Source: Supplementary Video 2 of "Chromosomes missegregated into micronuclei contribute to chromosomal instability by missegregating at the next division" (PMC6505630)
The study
The authors use PtK1 cells in culture to ask what becomes of cells carrying a micronucleus, a small separate DNA-containing body with its own nuclear envelope, formed from a whole chromosome that lagged behind in a previous division. Micronuclei were induced with 20 µM STLC for 3 hours, which was then washed out; cells were put back in fresh medium for 24 hours before live imaging.

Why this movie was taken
It belongs to long-term imaging in which micronucleated cells and neighbouring cells without a micronucleus were followed in the same field. Single panel, phase contrast (grey), no fluorescent marker, 40×/0.6 NA objective. White arrow: micronucleated cell; black arrow: cell without a micronucleus. Images were taken every 2 min for 17 hours; this clip covers 320 min, with the printed clock running from 158 to 478 min. Scale bar 5 µm.

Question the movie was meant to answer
What does each of the two marked cells do over this period, and does the cell with a micronucleus behave differently from the one without?

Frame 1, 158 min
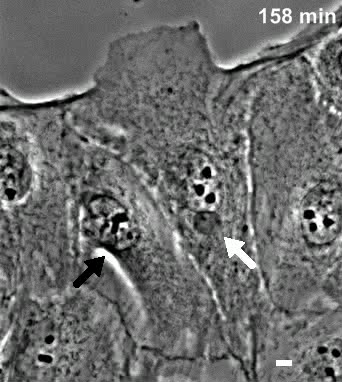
PtK1 cells are flat epithelial cells from rat kangaroo kidney that grow as a sheet and have few, large chromosomes, so nuclear changes can be followed without a label. STLC blocks kinesin-5 (Eg5), which separates spindle poles. After washout, spindles become bipolar but often keep faulty kinetochore attachments, so a chromosome can lag in anaphase and build its own envelope. Other work shows that micronuclei often have defective envelopes, import and replication. The test here is whether a cell carrying one still enters and completes mitosis like its neighbour, and where the extra chromatin goes.

Both marked cells still have intact nuclei. The micronucleated cell is in interphase: its main nucleus holds three compact, dense nucleoli in smooth nucleoplasm, and the round micronucleus sits against it, greyer and without an obvious nucleolus. That cell appears to lie at the free margin of the sheet and to spread a broad, thin lamella into the open space. The nucleus of the unmicronucleated cell is coarser, with irregular dark clumps and a distinct rim, so its chromatin may be starting to condense toward prophase. One phase-contrast frame cannot separate this from ordinary nuclear texture; loss of nucleoli and of the nuclear boundary would settle it.

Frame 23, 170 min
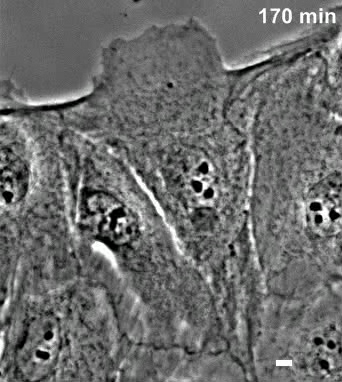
Neither marked cell has entered mitosis in these 12 minutes. The unmicronucleated cell keeps its nuclear boundary, its dark clumps and its large irregular nucleolar mass almost unchanged, so its chromatin has not clearly condensed further. Slow early prophase remains possible, since prophase in PtK cells can be long, but so does a coarse interphase nucleus.

The micronucleated cell is still in interphase, with its three nucleoli intact and presumably still making ribosomes. Its micronucleus stays pressed against the main nucleus and keeps the same density; its edge looks crisper in some frames than in others, without a trend. Nothing here suggests that its contents have leaked into the cytoplasm, although phase contrast cannot tell whether the envelope is sealed.

The same cell remains motile: its lamella ruffles and its margin is reshaped at the free edge, probably through actin assembly and retraction. Carrying a micronucleus has therefore not stopped its edge activity.

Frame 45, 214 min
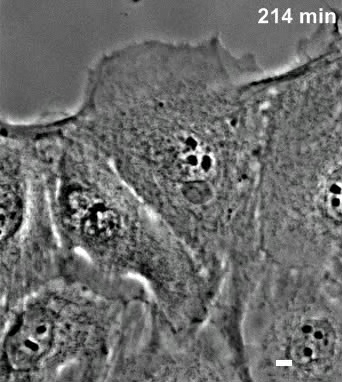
The cell without a micronucleus is probably in prophase, but its envelope is still intact. Its chromatin becomes somewhat more finely clumped by 206-214 min, and the nuclear border looks less smooth, as expected if chromosomes are condensing against the lamina. The nucleus nevertheless stays a bounded body and its large central nucleolar mass persists, so breakdown has not begun. The slow pace fits the long prophase of PtK cells; a coarse interphase nucleus is less likely but not excluded. The cell also narrows as its rear margin withdraws and its halo extends, which may be early mitotic retraction or ordinary contraction.

The micronucleated cell stays in interphase, with three nucleoli that shift relative to one another but do not dissolve. Its micronucleus remains a discrete, outlined body against the main nucleus, only slightly paler than before, so neither collapse nor merging is apparent. Its nucleus now lies closer to the free margin, where the lamella continues to reshape.

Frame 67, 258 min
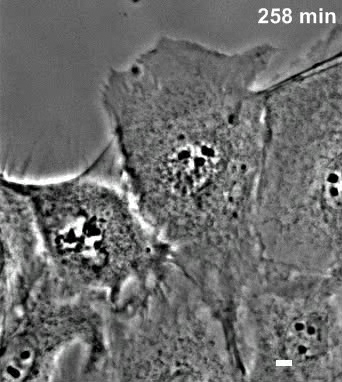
The cell without a micronucleus has gone through late prophase and entered prometaphase. Its nucleolar mass persists to about 232 min, disperses by 240-242 min, and gives way to condensed chromatin threads throughout a still-bounded nucleus at 244-248 min. The threads thicken abruptly at 250 min and spring out of their oval outline by 252 min, so the envelope breaks down at about 250-252 min. By 258 min a few thick chromosomes lie irregularly, with no metaphase plate. The cell also draws in its long tail and becomes compact, opening a gap beside its neighbour, as expected from mitotic loss of adhesion and cortical contraction.

The micronucleated cell keeps all three nucleoli, but the part of its nucleus away from them becomes granular from about 244 min and holds short dense threads by 256-258 min, probably prophase condensation. Its micronucleus remains traceable to about 256 min, but the enlarging nucleus presses against it, and a dark line marks the border between them. Its outer contour then fades, while its contents never turn into threads as dense as those next door. It may be condensing less or later than the main chromatin; thickness and overlap could also hide it, so neither rupture nor reincorporation is shown.

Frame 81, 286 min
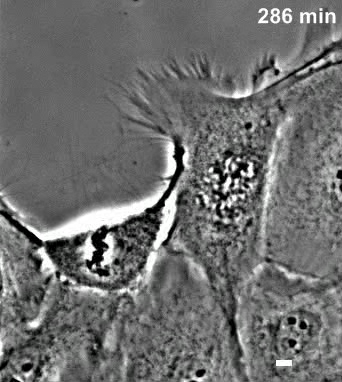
The cell without a micronucleus completes most of its chromosome congression, as spindle microtubules and kinetochore motors probably bring its chromosomes toward the equator. The scattered chromosomes form a ragged oblique band by 262 min, with arms and outlying chromosomes still projecting at 268-272 min. The band then turns and tightens into a compact plate by 282-286 min, implying a bipolar spindle that has rotated. No sister separation is visible, so the cell is at or near metaphase; phase contrast cannot show whether every kinetochore is attached.

The micronucleated cell also commits to mitosis, supporting the early prophase suspected at 258 min. Its nucleoli remain recognisable to about 282 min, shrink at 284 min and are gone by 286 min, when condensed threads fill the nuclear region. This is late prophase, about 45 min behind its neighbour; the envelope has not clearly broken down. Its lamella withdraws, quickly after 282 min, leaving retraction fibres still attached to the substrate.

The dark border between nucleus and micronucleus lasts to about 274 min and then disappears. Paler, finer clumps occupy the place where the micronucleus lay at 276-282 min and join the main mass of threads by 286 min. This would fit less condensed micronuclear chromatin mingling with the other chromosomes, but the two cannot be told apart, so its fate stays open.

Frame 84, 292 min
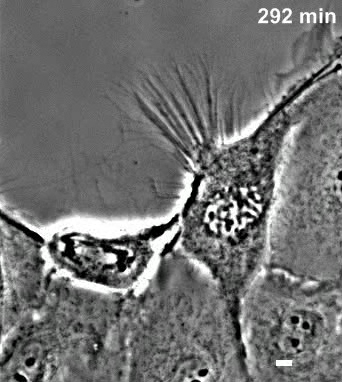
The cell without a micronucleus enters anaphase. Its single plate at 286 min becomes two closely spaced sets by 288 min, and these are clearly apart by 290 min and near opposite ends of the cell by 292 min. Separase has presumably cut cohesin after the spindle checkpoint was satisfied, letting kinetochore microtubules shorten while the spindle elongates. Dark strands along the edges of the interzone are probably trailing chromosome arms, though a lagging chromatid cannot be excluded. No cleavage furrow is clear yet.

In the micronucleated cell, the fine threads thicken into fewer, well-separated chromosomes, most clearly by 292 min, so envelope breakdown is probably under way or just complete. Its lamella collapses over these six minutes, leaving long retraction fibres that probably keep it anchored. A round dense body about 2 µm across moves inward with the retracting margin. The cell already carried this body in its cytoplasm in interphase, while the micronucleus was separately visible, so it is a granule or vesicle rather than condensed micronuclear chromatin.

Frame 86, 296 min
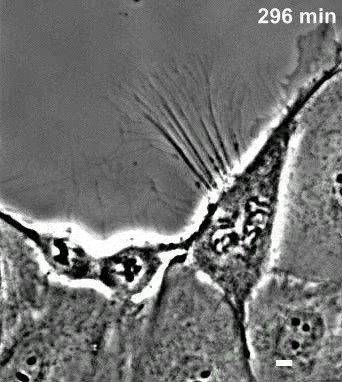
The cell without a micronucleus moves from anaphase into cytokinesis. Its two chromosome sets become more compact, and by 296 min a furrow has deeply pinched the cell between them, as expected if central-spindle and astral signals activate RhoA and an actomyosin ring. No distinct strand of chromatin crosses the furrow, which favours trailing arms over a lagging chromatid at 292 min, although dense material beside the furrow leaves some doubt.

The micronucleated cell is now in prometaphase, its nuclear envelope evidently broken down. Its single chromosome cluster loosens at 294 min and splits into two groups by 296 min. This is not anaphase, because no metaphase plate came first; more likely a spindle is forming in the clear zone, or chromosomes are attaching to whichever pole is nearer. Its margin keeps retracting, shedging more membrane into fibres, and the cytoplasmic granule is lost from view in the thickening, tapered end at 296 min. No chromosome can be singled out as coming from the micronucleus.

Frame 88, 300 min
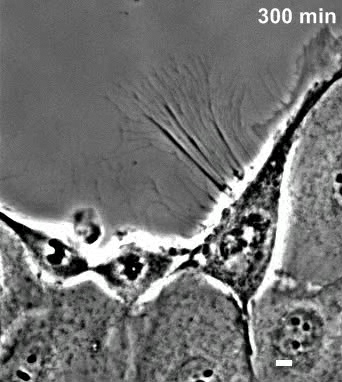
The cell without a micronucleus nearly completes furrow ingression: its actomyosin ring has probably narrowed the connection between the daughters to a thin bridge by 298 min, and it stays thin at 300 min. No chromatin strand is seen in the bridge, which further weakens the case for a lagging chromatid. The chromosome sets are now dense, lobed masses, as expected in telophase, but no new nuclear envelope is visible. A rounded body appears beside one daughter at 300 min. It may be a membrane bleb relieving cortical pressure, though floating material cannot be excluded.

The micronucleated cell remains in prometaphase. Its two chromosome groups draw back together by 298 min and surround a clear zone at 300 min, probably the forming spindle, which confirms that their separation was not anaphase. A small dense body lies just outside the cluster; it could be an unattached chromosome, micronuclear chromatin or a granule. The cell keeps contracting, while its remaining retraction fibres gather into fewer, thicker strands.

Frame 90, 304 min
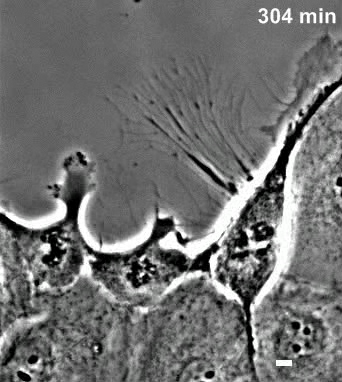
The cell without a micronucleus is now two daughters that are starting to leave mitosis and respread, as expected when Cdk1 activity falls, adhesions re-form and actin protrusion resumes. Both flatten and widen, and their compact chromosome masses loosen into separate clumps by 304 min, through flattening, early decondensation or both. New nuclear envelopes cannot be made out. One daughter pushes a broad, lobed protrusion over the free margin by 302 min, and the other follows with a smaller one. This makes the rounded body at 300 min more likely the start of that protrusion than floating debris. The daughters remain close together, and whether their bridge has been cut is unclear.

The micronucleated cell remains in prometaphase. Its chromosomes rearrange again into two groups across a clear band, one clustered and one drawn into a short row by 304 min. Without a preceding plate, this is more likely unfinished congression than anaphase. The small dense body is no longer distinct, so the micronuclear chromatin remains untraced.

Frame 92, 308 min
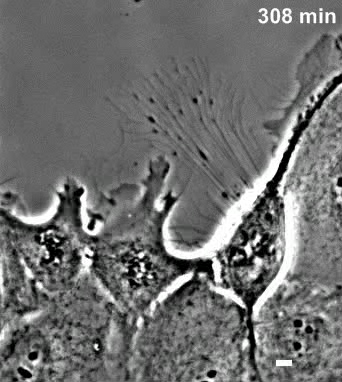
The two daughters of the cell without a micronucleus keep respreading, but unevenly. The daughter beside the micronucleated cell sends out a lobed protrusion by 306 min, which broadens into a thin lamella over the free margin by 308 min, probably driven by Arp2/3-based actin assembly as new adhesions form. The other daughter's earlier, taller protrusion bunches up and shortens, so its first extension was probably poorly anchored. Chromatin in both daughters is more dispersed, in smaller clumps, consistent with flattening and decondensation, but no nuclear rim or nucleolus is visible yet.

The micronucleated cell is still in prometaphase. Its two chromosome groups do not move apart; they regroup irregularly around the clear spindle region, supporting unfinished congression at 304 min. A round dense body lies away from the cluster, toward the cell's tapered end, at 306-308 min. It reappears where the cytoplasmic granule was lost at 296 min, so it is probably that granule, though an outlying chromosome cannot be excluded. The thick retraction strands thin into beaded fibres, probably as their cytoplasm drains or breaks up under membrane tension.

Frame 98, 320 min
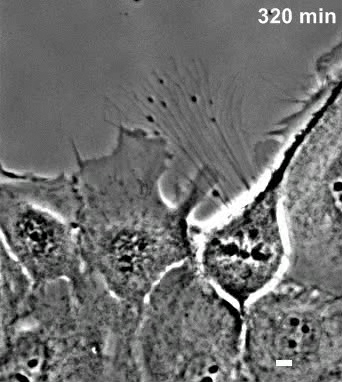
The micronucleated cell is now congressing its chromosomes. They regroup irregularly around the clear spindle region until 312 min, gather into a broad, branched band by 314-318 min, and form a ragged plate by 320 min, so a largely bipolar spindle is probably aligning them. This supports reading the earlier two groups as unfinished congression. A round, armless body about 2 µm across lies off the plate on the free-margin side. It is probably the cytoplasmic granule, because PtK chromosomes are rods with arms, but it was lost among the chromosomes at 310-312 min, so a chromosome or micronuclear chromatin is not excluded. Another dense body near one end of the plate may be an unaligned chromosome. Its neighbour formed a comparable band within about 12 min of envelope breakdown, whereas this cell has taken about 27 min. One pair cannot tie the delay to the micronucleus. The cell also rounds further, probably through cortical tension.

The two daughters spread quickly, merging their lobed protrusions into broad lamellae by 316 min. The nearer one extends among the retraction fibres and narrows the gap beside the dividing cell. Their chromatin now forms finer clumps within rounded nuclear areas, consistent with decondensation, though no definite rims are visible.

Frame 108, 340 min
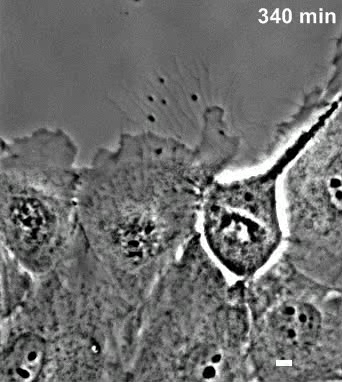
The micronucleated cell remains in mitosis without reaching anaphase. Its chromosomes stay in an irregular band that tilts and breaks into uneven segments, then bows into an arch by 340 min, so spindle forces are still moving them and alignment looks incomplete. The round body on the free-margin side stays off the band throughout without showing arms, which suits a cytoplasmic granule better than a chromosome. By 340 min a further dense body lies beyond one end of the band and may be an unaligned chromosome. About 45-48 min have passed since envelope breakdown, whereas its neighbour reached anaphase in about 37 min. Kinetochores that still lack stable attachment could be keeping the checkpoint on, but the cause is not shown. A micronuclear chromosome need not be the source: in human RPE-1 cells, misaligned chromatids from micronuclei recruited little Mad1 and barely changed mitotic timing (PMC6051344).

The two daughters extend broad lamellae, and the nearer one covers the bases of the old retraction fibres, sending a lobe among them by 340 min. It also closes in on the dividing cell, where short radial streaks suggest new contacts. Both daughters' chromatin remains clumped, so nuclear recovery lags behind spreading.

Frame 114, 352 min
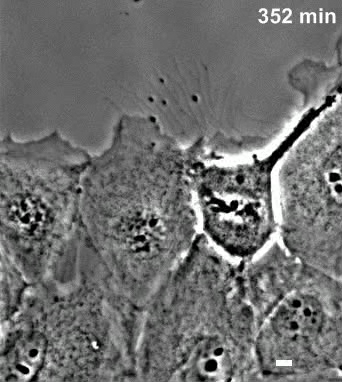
The micronucleated cell nearly assembles a metaphase plate but does not hold it. Its arched chromosomes straighten into a compact band by 344 min, which then tilts, bows and breaks into two ragged segments by 350-352 min, with arms projecting on both sides. The segments do not separate toward opposite poles, so this is not anaphase; uneven kinetochore pulling or unstable attachments probably keep shifting the plate. About an hour has now passed since envelope breakdown, consistent with continued checkpoint signalling, though this is not shown.

The dense body near one end of the band seems to join it by 346-348 min, favouring an unaligned chromosome. The rounder body on the free-margin side keeps its distance while the chromosomes tilt and break ranks, so it is apparently not under spindle control, which further favours the cytoplasmic granule over micronuclear chromatin.

The nearer daughter withdraws its narrow lobe from among the retraction fibres while its main lamella advances, probably because the lobe was poorly anchored. Both daughters' chromatin remains clumped, without clear nuclear rims.

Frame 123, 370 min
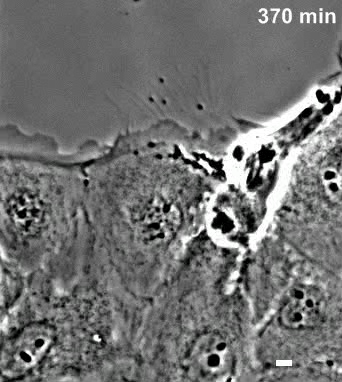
The micronucleated cell has satisfied or overridden its checkpoint and is dividing. Its plate closes into a single band by 356 min, opens into a ring-like figure around a clear centre at 358-360 min, probably early anaphase with trailing arms, and resolves into two opposed chromosome sets by 362 min. These compact by 364-366 min, and by 370 min a furrow has deeply constricted the cell. Anaphase thus began about 65 min after envelope breakdown, roughly 1.7 times as long as in its neighbour, but mitosis was not blocked.

Dark strands run from the free-margin set toward the equator at 364-368 min and end up in that daughter as an elongated mass near the furrow at 370 min. They could be lagging chromatin, perhaps the micronuclear chromosome, or trailing arms and bunched cytoplasm like those in the neighbour. The round free-margin body is overtaken by the chromosome set at 358-360 min and lost. Small rounded blebs appear outside the margin from 360 min, and the free-margin daughter is pushed toward the cell's old extension, which swells and beads, probably as cortical contraction drives cytoplasm into it.

The other cell's daughters smooth their lamellae; their chromatin remains clumped.

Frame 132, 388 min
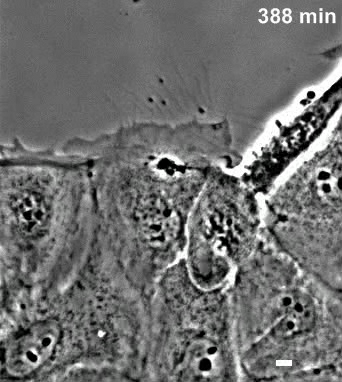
The micronucleated cell's two daughters are leaving mitosis, but they spread very differently. The sheet-side daughter flattens quickly and wedges between its neighbours, and by 386-388 min it fills a rounded territory with a smooth cell border. Its compact chromosome mass loosens into separate short clumps from 374 min, through flattening and probably early decondensation; no nuclear rim is visible. The free-margin daughter moves outward and elongates along the old extension, staying thick and granular with small blebs, probably because it has little adhesion there. Its chromatin can no longer be distinguished, and the elongated mass seen at 370 min merges into this granular cytoplasm, so lagging chromatin is neither supported nor excluded. No new micronucleus can be identified in either daughter.

The beaded retraction strand contracts into one compact body by 382-388 min, probably recoiling as its attachments release. Beside it, the other cell's nearer daughter extends a lobe, then broadens it into a wide lamella. Its chromatin gathers into fewer dark bodies within a paler nuclear area, possibly re-forming nucleoli.

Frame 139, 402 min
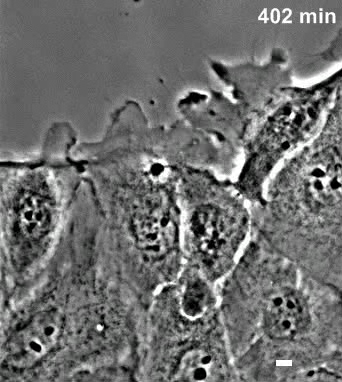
The micronucleated cell's free-margin daughter now re-adheres and respreads, some 20-30 min after its furrow closed. Its surface blebs cluster on the open side at 390-392 min, and from there a ruffled lamella breaks out by 394 min and fans over bare substrate by 398-402 min. Actin assembly and new adhesions have probably taken over from pressure-driven blebbing. As the cell thins, a nuclear region with three dense bodies, probably nucleoli, becomes visible, so the chromatin lost from view at 388 min was probably hidden by cell thickness. A fourth dense body, round and about 2 µm wide, lies apart at the nuclear edge toward the sister. It resembles the granule carried through mitosis in this half of the cell; a nucleolus or chromatin clump is possible, but it does not look like the parent's larger, grey micronucleus.

The sheet-side daughter gives back some ground: its deep extension narrows into a rounded lobe, joined by a neck, probably squeezed by neighbours and pulled in by cortical tension. Its chromatin gathers into a bounded oval area, suggesting a re-forming nucleus.

The other cell's nearer daughter advances its lamella toward the free-margin daughter's, while the old retraction remnant rounds into a compact sphere.

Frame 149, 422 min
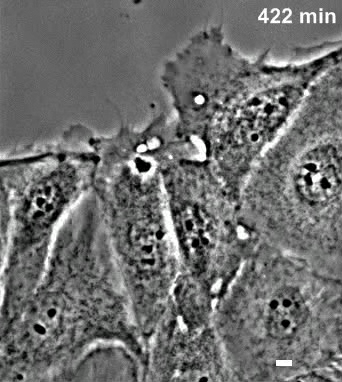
The two daughters of the micronucleated cell are returning to interphase. In the sheet-side daughter, the scattered chromatin clumps give way to a few discrete round bodies by 422 min, probably re-forming nucleoli. Its bright edges fade as it thins and probably rebuilds junctions, and the neck to its lobe disappears.

In the free-margin daughter, separate lobes merge into one broad lamella by 416 min. It folds back as a ruffle at 418 min and extends again by 422 min, when a bright round vesicle lies inside, possibly a macropinosome. This daughter also closes most of the gap beside its sister, leaving a small pocket. Its isolated dense body becomes rounder, with a thin bright halo, and keeps its place at the edge of the nuclear area, while the three main bodies stay angular like nucleoli. A cytoplasmic granule held beside the nucleus is therefore the likeliest reading, though a nucleolus is not excluded without a clear rim.

The other cell's nearer daughter retracts its tall lobe after 408 min, probably as its neighbour crowds the margin. Bright vesicles appear there, and its nucleolus-like bodies stand out more clearly.

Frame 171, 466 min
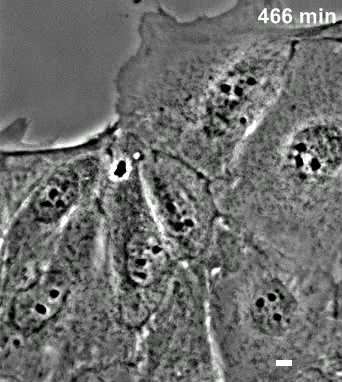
The micronucleated cell's daughters are now integrating into the sheet. The free-margin daughter advances its broad lamella over bare substrate and, by about 452 min, reaches the sheet margin near the retraction remnant. Its bright vesicle shrinks and is gone by about 450 min, consistent with the suggested macropinosome. The pocket between the sisters closes by 436 min; a thin, sharp border appears by 440-444 min and persists, probably a new cadherin-based junction. A dense dot on it is probably a midbody remnant, as dots of this kind also mark the border between sister cells elsewhere in this study, though a membrane fold is possible. The sheet-side daughter withdraws its deep tail by 466 min, becoming compact.

The sheet-side daughter's oval nucleus becomes clearer, its dense bodies enlarging in a way that suggests nucleoli growing or fusing. In the free-margin daughter, the isolated round body travels with the three nucleoli but stays at the rim of the nuclear area, so it is inside or attached to the nucleus, or a granule held against it. No grey micronucleus like the parent's is visible in either daughter.

The other cell's nearer daughter now shows a definite nuclear outline around discrete nucleoli, confirming interphase. It narrows to about 444 min, then respreads.

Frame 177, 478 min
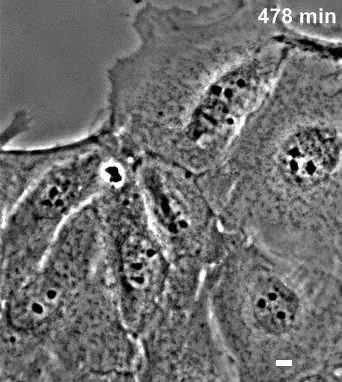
The micronucleated cell's daughters remain viable and are settling into interphase. In the free-margin daughter, the nuclear area becomes narrower and more clearly bounded, probably as the envelope rebuilds while surrounding cytoplasm compresses it; a straight dark bar across it may be a nuclear fold. The isolated round body stays at the nuclear edge as the three nucleoli shift toward the advancing lamella. It is most likely the inherited cytoplasmic granule, less likely a nucleolus.

The sheet-side daughter's nucleus also narrows, and its upper nucleolus-like body lengthens. That daughter appears to spread back toward its sheet neighbours after withdrawing its tail. The sister border shifts but keeps its dense dot, supporting a structure anchored there, probably a midbody remnant. The other cell's nearer daughter tapers at its deep end while keeping distinct nucleoli.

Overall, both marked cells divided and their daughters respread. The micronucleated cell entered later and took about 1.7 times as long from envelope breakdown to anaphase, but this pair cannot show that its micronucleus caused the delay. The micronuclear chromatin was never traced securely, and no new micronucleus is evident.

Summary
PtK1 cells divide by condensing their chromosomes, dissolving the nuclear envelope, aligning chromosomes on a spindle, separating sisters and then rebuilding nuclei while readhering. Both marked cells went through this sequence. The cell without a micronucleus was probably in prophase early on. Its envelope broke down at about 250-252 min, a plate formed by 282-286 min, anaphase began at about 288 min, and a furrow pinched it by 296 min. Its daughters were respreading by 302-304 min.

The micronucleated cell began to condense its chromatin at about 244-258 min, lost its nucleoli by 286 min and broke down its envelope at about 292-294 min. Its micronucleus faded against the nucleus as condensation advanced. Its chromosomes first formed a ragged plate at about 320 min, which repeatedly tilted and broke up, as expected if some attachments were unstable and kept the spindle checkpoint active. Anaphase followed at about 358 min and furrowing by 370 min. By 478 min its daughters had respread, with distinct nucleolus-like bodies. Spindle forces, checkpoint activity and adhesion molecules are inferred, because phase contrast shows only chromosomes, nucleoli and cell margins.

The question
Partly answered. Both marked cells enter mitosis, divide in two and give daughters that survive to the end, so a micronucleus did not prevent division here (158, 292, 308, 388 and 478 min). The micronucleated cell behaved differently in timing: it entered about 45 min later and took about 65 min from envelope breakdown to anaphase, against about 37 min in its neighbour. At 308 min it was still in prometaphase while its neighbour's daughters were respreading. Later entry may only reflect cell-cycle position, and one pair cannot show that the micronucleus caused the slow mitosis; residual STLC effects or a different chromosome number could contribute. Two micronucleated cells in other movies of this study reached anaphase about 25-33 min after envelope breakdown, one of them with a chromosome that never aligned, so a micronucleus does not always slow mitosis. The micronuclear chromatin was not traced and no new micronucleus is evident, so its inheritance remains unanswered.

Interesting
First, the micronucleated cell's plate kept breaking up for about half an hour. The round body beside it is an unlikely cause: a matching granule lay in the cytoplasm before mitosis, and a similar body sits beside one daughter's nucleus afterwards, though it was lost from view twice. Nor need the micronuclear chromosome be responsible, because in human RPE-1 cells misaligned micronuclear chromatids recruit little Mad1 and barely change mitotic timing (PMC6051344). The instability is clear, its source unknown. Imaging labelled histone, CENP-A and Mad1 would show which kinetochores signal, with a Mps1 inhibitor to ask whether the delay needs the checkpoint.

Second, its daughters respread unequally: at 388 min the sheet-side sister was flat while the free-margin sister was still thick and blebbing. Neighbour contact or local adhesion may set recovery speed, or the sisters may have inherited different chromosomes; dark strands near the free-margin daughter's furrow at 364-370 min may be a lagging chromosome or only trailing arms and cytoplasm. The asymmetry is clear, the cause a guess. Dividing cells on micropatterns and counting sister chromosomes would separate these.

Third, the retracting cell left fibres that beaded, and a neighbour's daughter later spread among them. They may offer adhesion cues, though spreading into open space needs no guidance; confidence is low. Laser-cutting the fibres and imaging integrins would test it.

